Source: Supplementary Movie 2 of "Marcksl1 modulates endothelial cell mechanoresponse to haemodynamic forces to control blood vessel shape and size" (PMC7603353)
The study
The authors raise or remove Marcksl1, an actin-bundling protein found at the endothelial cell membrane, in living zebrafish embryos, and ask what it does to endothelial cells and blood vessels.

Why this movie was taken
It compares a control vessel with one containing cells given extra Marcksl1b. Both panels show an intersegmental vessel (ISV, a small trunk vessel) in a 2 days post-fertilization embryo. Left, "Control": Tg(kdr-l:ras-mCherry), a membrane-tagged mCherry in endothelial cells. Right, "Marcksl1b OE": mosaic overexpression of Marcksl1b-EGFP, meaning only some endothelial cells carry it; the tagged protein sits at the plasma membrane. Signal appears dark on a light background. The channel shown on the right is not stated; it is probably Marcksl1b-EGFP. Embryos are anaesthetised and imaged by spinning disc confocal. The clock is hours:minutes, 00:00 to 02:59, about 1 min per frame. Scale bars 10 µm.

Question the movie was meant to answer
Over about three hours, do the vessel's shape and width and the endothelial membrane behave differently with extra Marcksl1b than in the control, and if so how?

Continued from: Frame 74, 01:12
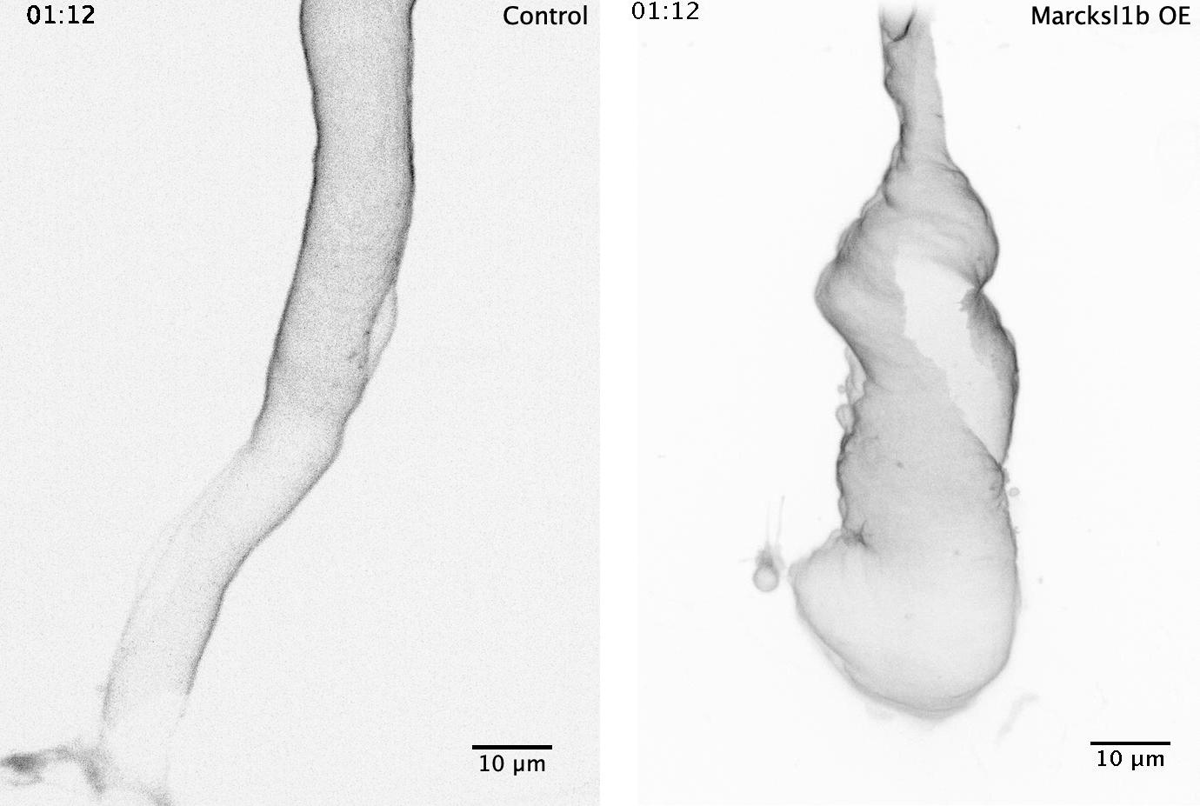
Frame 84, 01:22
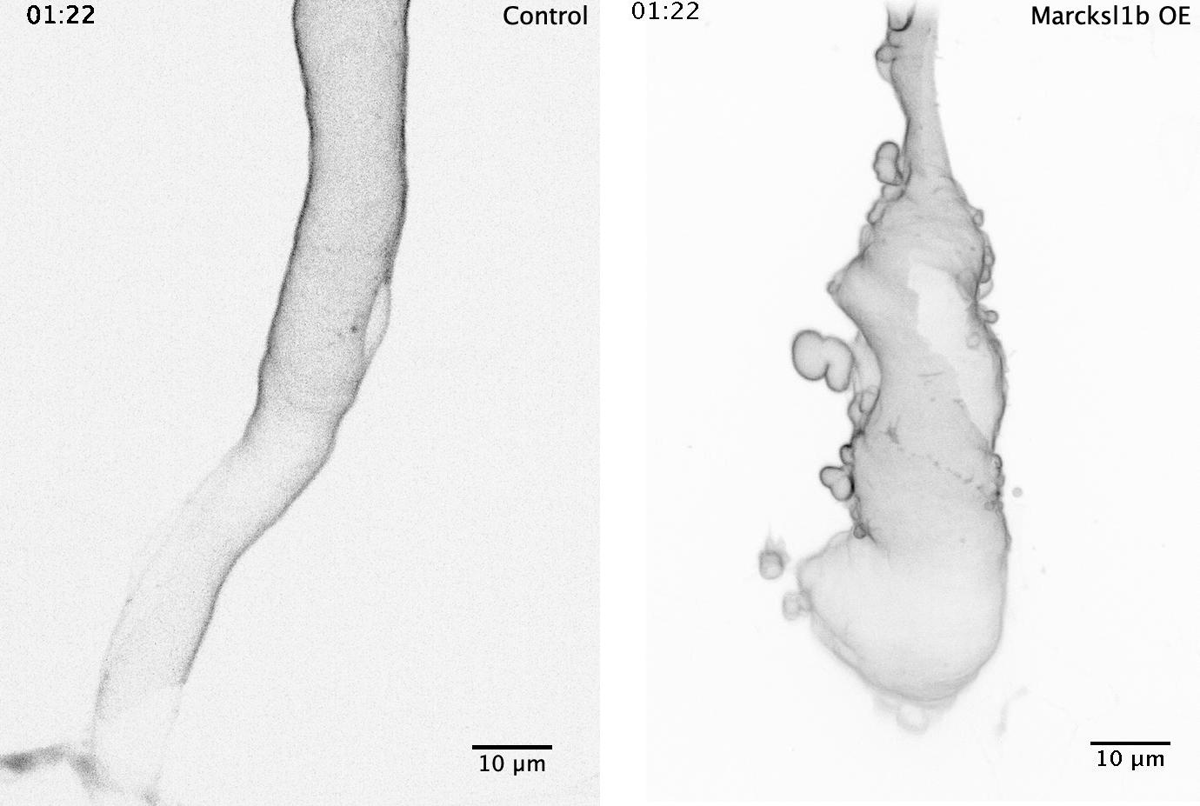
The endothelial cells with extra Marcksl1b have returned to vigorous blebbing as the wall deflates, slowly at first and then fast. From 01:14 to 01:19 the middle narrowed by about 6% and the base by about 2%, while single blebs formed; one where the neck meets the shoulder rounded up, folded by 01:17 and had shrunk by 01:19. In the concave flank, a bud of about 3 µm became an eight-micrometre, multi-lobed bleb within about a minute, then reshaped into two lobes. Such rapid, local inflation suggests cortical detachment at that spot, but slackening of the wall had already begun, so the two cannot be separated here.

From 01:20 narrowing sped up: by 01:22 the shoulder, middle and base were all roughly a tenth narrower than at 01:12, and blebs covered both flanks and reached the base. Lost pressure or contraction probably recruited more sites. Blebs projecting beyond the wall must lie on its outer, tissue-facing side.

A row of dense points now runs from the spiky mid-wall clump toward the patch's tip, strengthening the case for a cell border there. The stalked swelling's filopodia shortened; the control tube stayed smooth.

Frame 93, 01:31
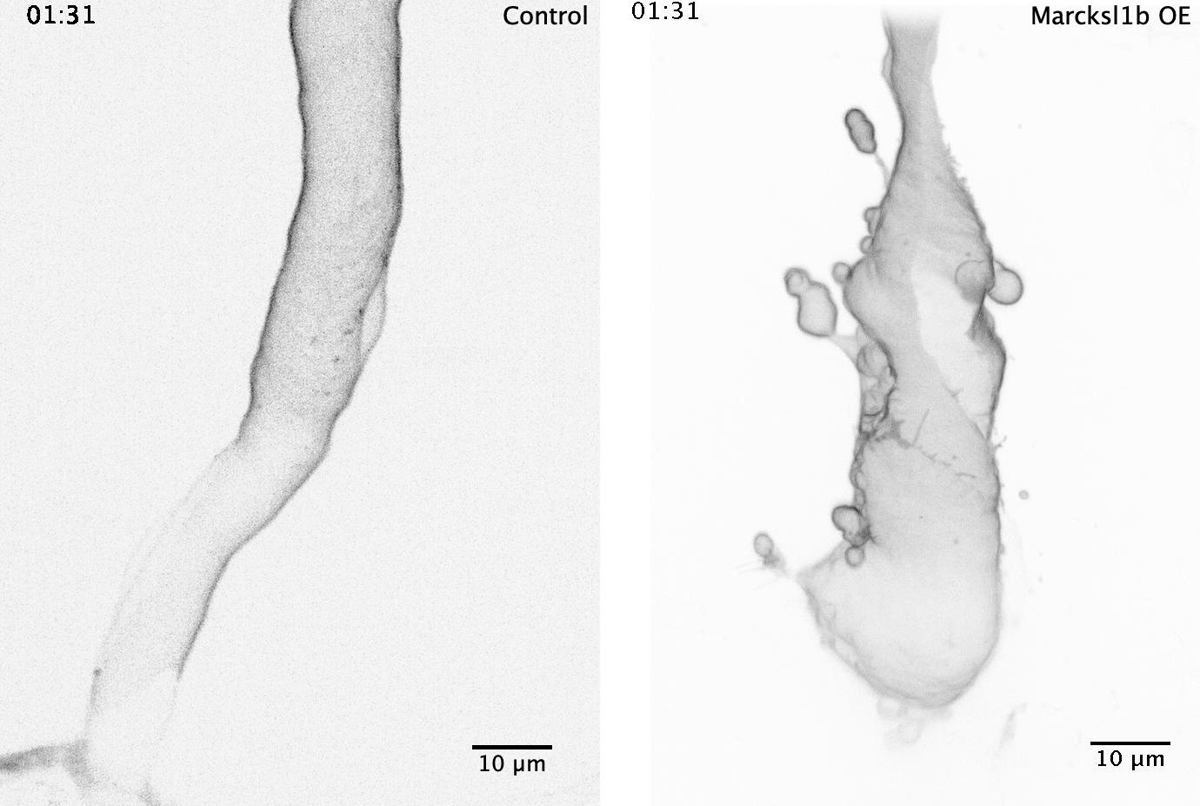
The endothelial cells with extra Marcksl1b are now letting some blebs move away from the wall on stalks, rather than pulling each one back, after the vessel finishes deflating. By 01:25 the middle and shoulder had lost a further tenth or so, and the shoulder then rounded out again while the middle stayed near 18 µm. The neck–shoulder bleb elongated from 01:27, and by 01:31 hung on a fine tether a few micrometres long. The large flank bleb kept reshaping but never retracted; from 01:23 a pale membrane bridge appeared, which by 01:31 joined the bleb to the wall. Repeated reshaping suggests that these bulbs rebuild a contractile cortex while their necks stay constricted. The stalked swelling near the base may have begun this way, but neither separation nor scission is visible.

Elsewhere cycling continued: many small blebs on the opposite flank gave way to short filopodia, then a two-lobed bleb inflated beside the pale patch by 01:31. The probable cell border sharpened into a continuous spiky line, then thinned, leaving one straight filopodium, consistent with local actin bundling.

From 01:26 the middle hardly changed, so stalking and reshaping can proceed without further deflation. The control tube stayed smooth.

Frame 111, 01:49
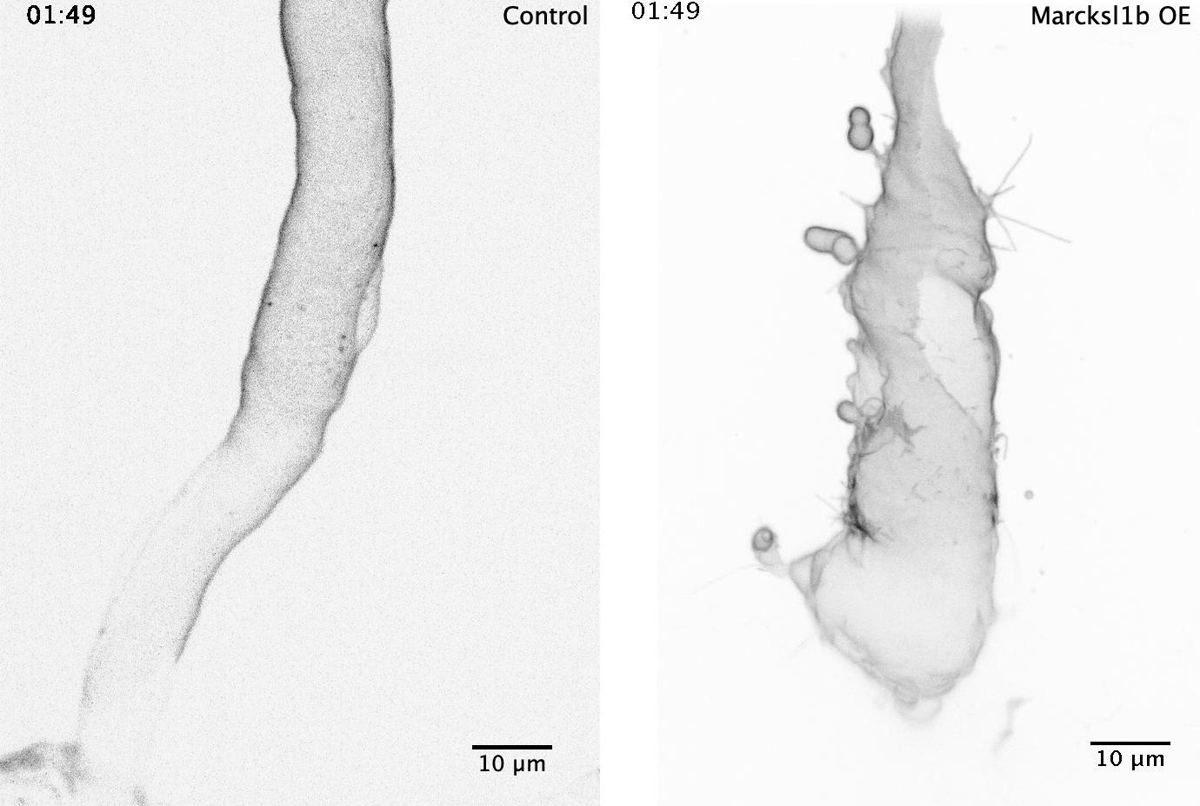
The endothelial cells with extra Marcksl1b keep converting membrane between blebs, folds and filopodia while the vessel holds nearly steady, with its middle near 17–18 µm and its base near 25 µm. This strengthens the view that local cortical turnover can sustain blebbing without further vessel deflation. The large flank bleb stayed inflated until 01:36, collapsed within the next minute into a horn-shaped stub on its bridge, re-inflated to a sphere of about 4 µm at 01:39, then subsided against the wall by 01:42; so a narrow-necked bleb can still be taken back, probably by draining through its neck. The neck bleb instead stayed tethered, reshaping from round to angular to two-lobed. A shoulder bleb also folded and re-inflated, protruding as two lobes by 01:49.

Filopodia regrew to about 10 µm on the shoulder, and a dense tuft persisted where the middle meets the base. The stalked swelling sprouted many filopodia around 01:37–01:40, then lost most and rounded up, suggesting one membrane region alternates between bundled-actin protrusion and pressure-driven rounding. The probable cell border was a fine continuous line at 01:46, then fragmented. The control tube stayed smooth.

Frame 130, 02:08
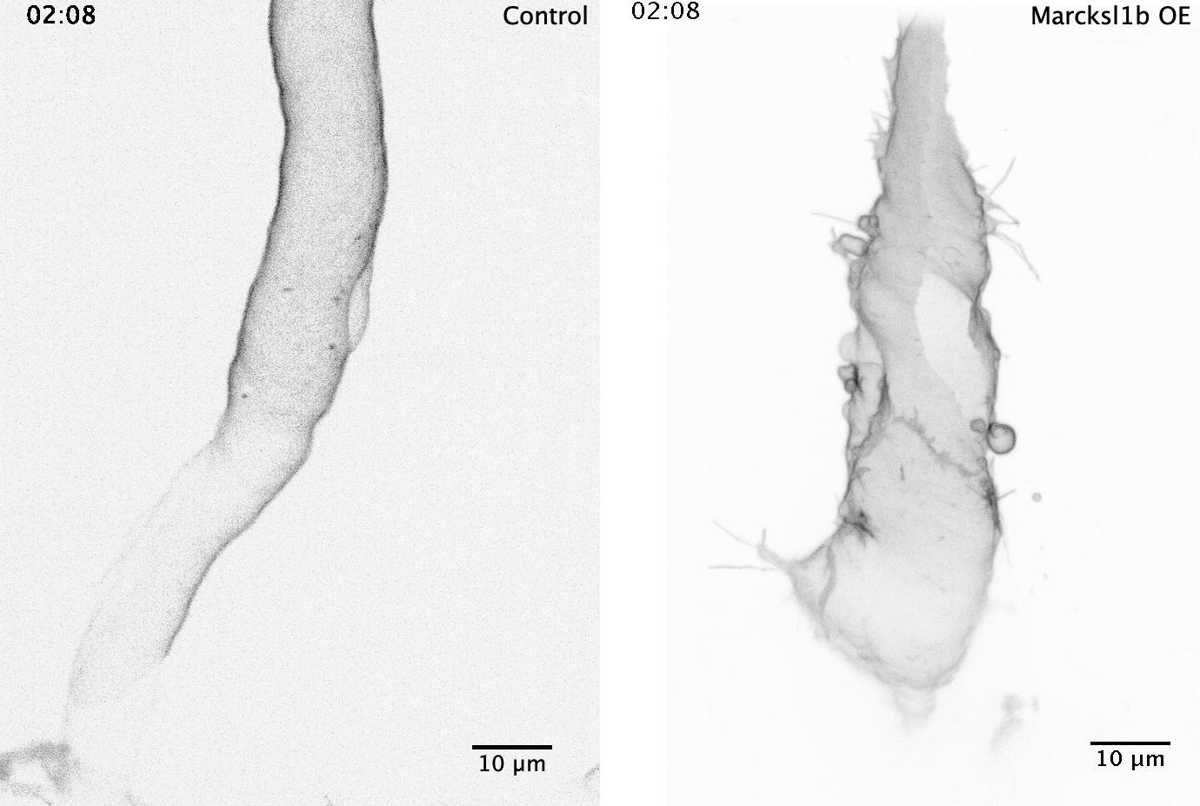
The endothelial cells with extra Marcksl1b are assembling a continuous Marcksl1b-rich line across the mid-wall while the vessel keeps its width, about 17–18 µm in the middle. At 01:52 the dense clump spread into a web, and a separate spiky patch appeared along the same path. By 01:55 a line reached the opposite flank; by 01:59 it was a thick, fringed band, later thinning but persisting to 02:08. Its full span strengthens the cell-border reading, and the fringe probably marks short protrusions of one cell over its neighbour; whether it is rich in actin is not shown.

The tethered neck bleb was drawn against the wall by 01:51, had flattened onto it by 01:55 and was gone by 01:59, so stalking did not commit it to separation as I had implied. The shoulder bleb shrank and drew close to the wall. A new narrow-necked bleb inflated on the opposite flank, crumpled around 02:02, then re-rounded.

The stalked swelling gave way to a tapered tip with filopodia up to about 10 µm, supporting alternation between pressure-driven rounding and bundled-actin protrusion. The narrow neck itself widened by about 1 µm. The control tube stayed smooth, and has reached about 12 µm.

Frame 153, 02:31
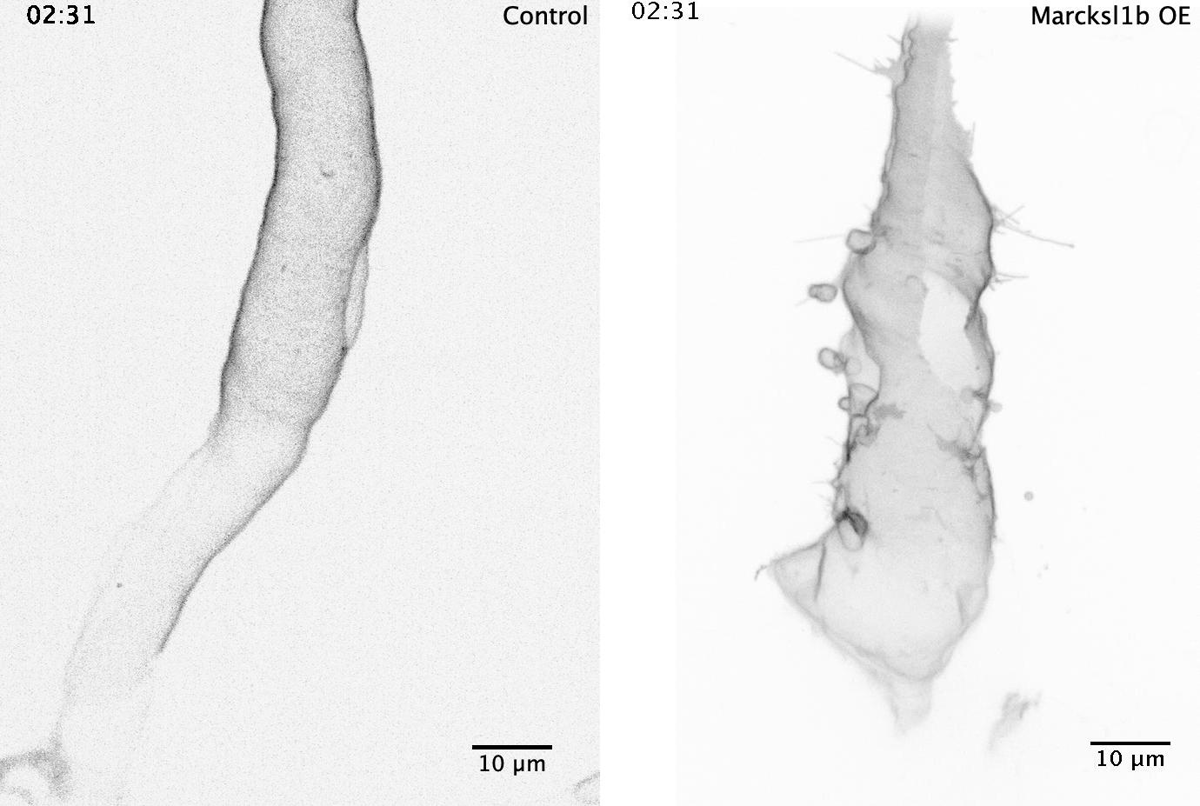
The endothelial cells with extra Marcksl1b are again pushing blebs out on narrow stalks, this time two on the same flank. They grew between 02:12 and 02:16 and by 02:19 were bulbs about 5–7 µm long standing clear of the wall, the lower one on a fine tether. Both then shrank to roughly 3 µm; the lower drew back toward the wall, probably emptying through its stalk. The upper shows no connection by 02:31, so scission or a tether too thin to see are both possible. The opposite bleb flattened against the wall by 02:17, re-inflated beyond it at 02:21, crumpled by 02:23 and was then largely resorbed.

The probable cell border thickened and branched toward the patch's tip at 02:12–02:16, perhaps where three cell edges meet. It broke into two patches, bridged thinly again at 02:27, then reopened, so this structure turns over within minutes rather than being steadily built, as I implied.

The filopodial tuft above the base gave way to a dense bleb, while the base tip did the reverse, rounding up at 02:10–02:12 and then bearing a filopodium over 10 µm long by 02:17: two more switches between protrusion types. The middle stayed near 18 µm, and the control tube remained smooth.

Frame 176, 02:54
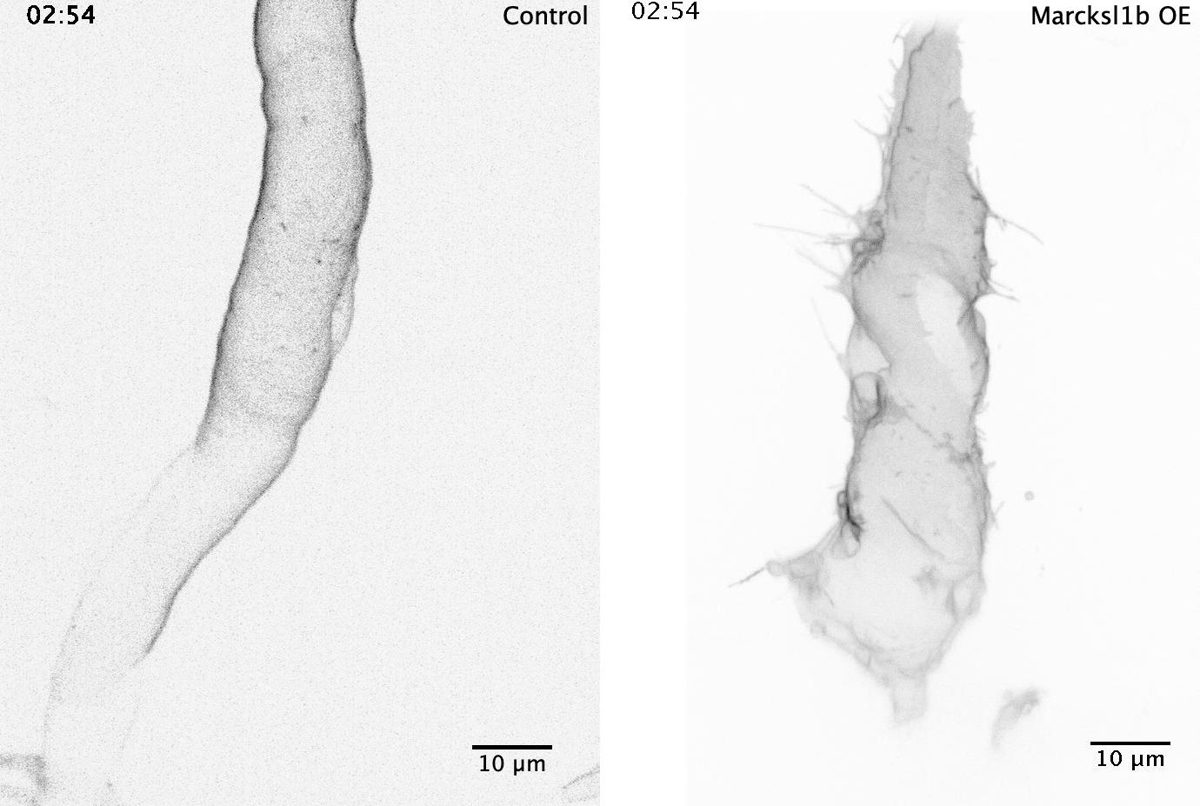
The endothelial cells with extra Marcksl1b are shifting from stalked blebs to filopodia as the vessel slackens slightly. A shoulder bleb pushed out as two lobes by 02:39, returned to the wall by 02:43, and briefly pushed out again at 02:48. The upper flank bulb I thought might have been cut off kept reshaping, and from 02:43 a thin strand visibly tied it to the flank membrane; the bulb was gone by 02:50, so resorption is likelier than scission. Around the shoulder, filopodia then reached over 10 µm, and the tapered base tip held a similar one from 02:43. Bundled-actin protrusion thus again follows bleb collapse, though whether one causes the other is unclear.

The probable cell border rejoined across the mid-wall by 02:43, with looping offshoots, then pared down to a fine oblique line by 02:54, fitting a lasting border with transient protrusions along it.

The middle and base narrowed by roughly 5–10%, the shoulder less, the pale patch thinned, and the base rim crumpled, suggesting lost wall tension. The control tube stayed smooth and held near 12.5 µm.

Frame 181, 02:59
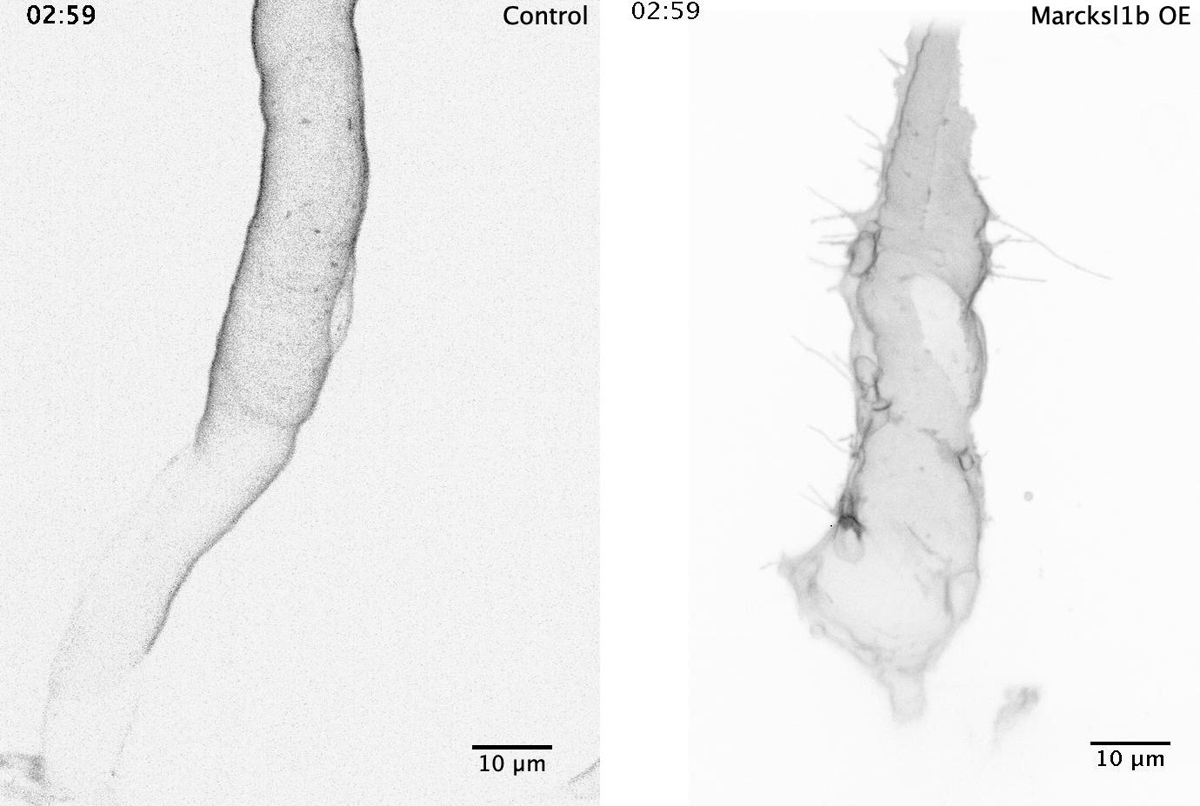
The endothelial cells with extra Marcksl1b end the movie still exchanging blebs and filopodia, while the vessel's middle eases by about another 5%, to near 16–17 µm. One shoulder filopodium grew from about 7 to 17 µm, mostly by 02:56, while those on the opposite shoulder and the base tip shortened. Filopodia thus extend and retract independently, which suggests local actin assembly rather than a cell-wide switch. On the flank, a bleb inflated into two lobes by 02:56 and was crumpling into folds a minute later, as another swelled to an oval on the shoulder.

The probable cell border rejoined across the mid-wall by 02:57, then thinned, with a small ring-shaped bleb at its far end by 02:59.

Across three hours the control stayed smooth and without blebs or filopodia but widened steadily, from about 9.5 to 12.5 µm. The overexpressing vessel instead swelled and shrank in abrupt steps, ended slightly narrower in the middle than it began, and never stopped remodelling for long. This fits weak membrane–cortex anchoring, a yielding wall and excess bundled actin, although this is one vessel per condition, and pressure and actin were not measured.

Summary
An intersegmental vessel keeps its calibre by balancing outward lumen pressure against endothelial junctions and the actin cortex beneath each cell membrane. The control cells stayed a smooth tube without blebs or filopodia, but widened gradually, mostly after 00:20, from about 9.5 to 12.5 µm. The vessel with Marcksl1b-overexpressing cells was already wide and irregular at 00:00, covered in filopodia and bleb-like swellings. Its cells inflated, crumpled and resorbed blebs within minutes. The wall swelled abruptly at 00:14–00:15 and again at 00:35–00:37, then climbed further from 00:43, dipped at 00:51–00:56, and peaked around 01:05, with bulges of 21–23 µm and a base near 30 µm. It became nearly smooth on the long plateau. It then deflated, slowly at first and fast at 01:20–01:25, as vigorous blebbing returned, and some blebs became stalked from 01:31. Thereafter the middle stayed near 17–18 µm, slackening slightly after 02:31, while blebs, filopodia and a spiky probable cell border kept turning over until 02:59. Weak membrane–cortex anchoring, a yielding wall and excess bundled actin would explain this, but none was measured.

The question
Yes, the two vessels behave differently. The overexpressing vessel is wider and uneven, its width rises and falls in abrupt steps, and its membrane repeatedly makes blebs and filopodia; the control widens slowly and in one direction, and makes neither. The gap in width therefore shrinks, from nearly twofold in the middle at the start to about a third at the end. The clearest frames are 00:00 and 00:27 (protrusions), 01:05–01:12 (smooth, swollen wall), 01:31 (stalked blebs), 02:08 (border) and 02:59 (both behaviours persisting). The answer is clear for this pair but partial as a test of Marcksl1b: there is one vessel per condition, the panels probably show different reporters, no EGFP-only vessel is included, and the control's own widening is unexplained. In other work intersegmental vessels narrow or hold their diameter between 2 and 3 days (PMC12848307), so changing flow or imaging conditions may contribute. Widening of the overexpressing vessel began before filming, so its origin is unseen, although its narrow neck, 5–6 µm around 01:24, widened to about 8 µm by the end.

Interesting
1. Width and protrusions move in opposite directions. Filopodia and blebs vanish within a minute or several minutes of swelling (00:15, 00:36, 00:43–00:49, 00:57–01:01), and blebs break out as the wall narrows (00:16, 00:51, 01:20–01:25), while the stalked structure near the base kept its filopodia at 00:57–01:05. Stretching probably takes up slack membrane and opposes protrusion. Moderate confidence, because blebbing also occurs at steady width (00:19–00:27, 01:31–01:49). Test: image a membrane-tension sensor and blood flow while altering heart rate.

2. Stalked blebs can be taken back, and blebs and filopodia alternate at the same sites (base structure, 01:31–02:17; shoulder, 02:39–02:54). In a companion recording, blebs on Marcksl1-overexpressing vessels contain the dye carried in the blood, so these are probably outpouchings of the thin wall filled from the lumen. Bundled actin may form as detached membrane regains a cortex. Confidence is high for the alternation and low for the mechanism. Test: film Lifeact, myosin, a membrane marker and a lumen dye together, then inhibit myosin or Arp2/3.

3. A spiky line repeatedly assembles across the mid-wall, leading to the tip of a pale patch (01:22–02:59). It probably marks a border between cells, with one cell's protrusions overlapping its neighbour, and the patch a poorly expressing cell. Moderate confidence. Test: label VE-cadherin or ZO-1 and all endothelial membranes, and compare borders between expressing and non-expressing cells.

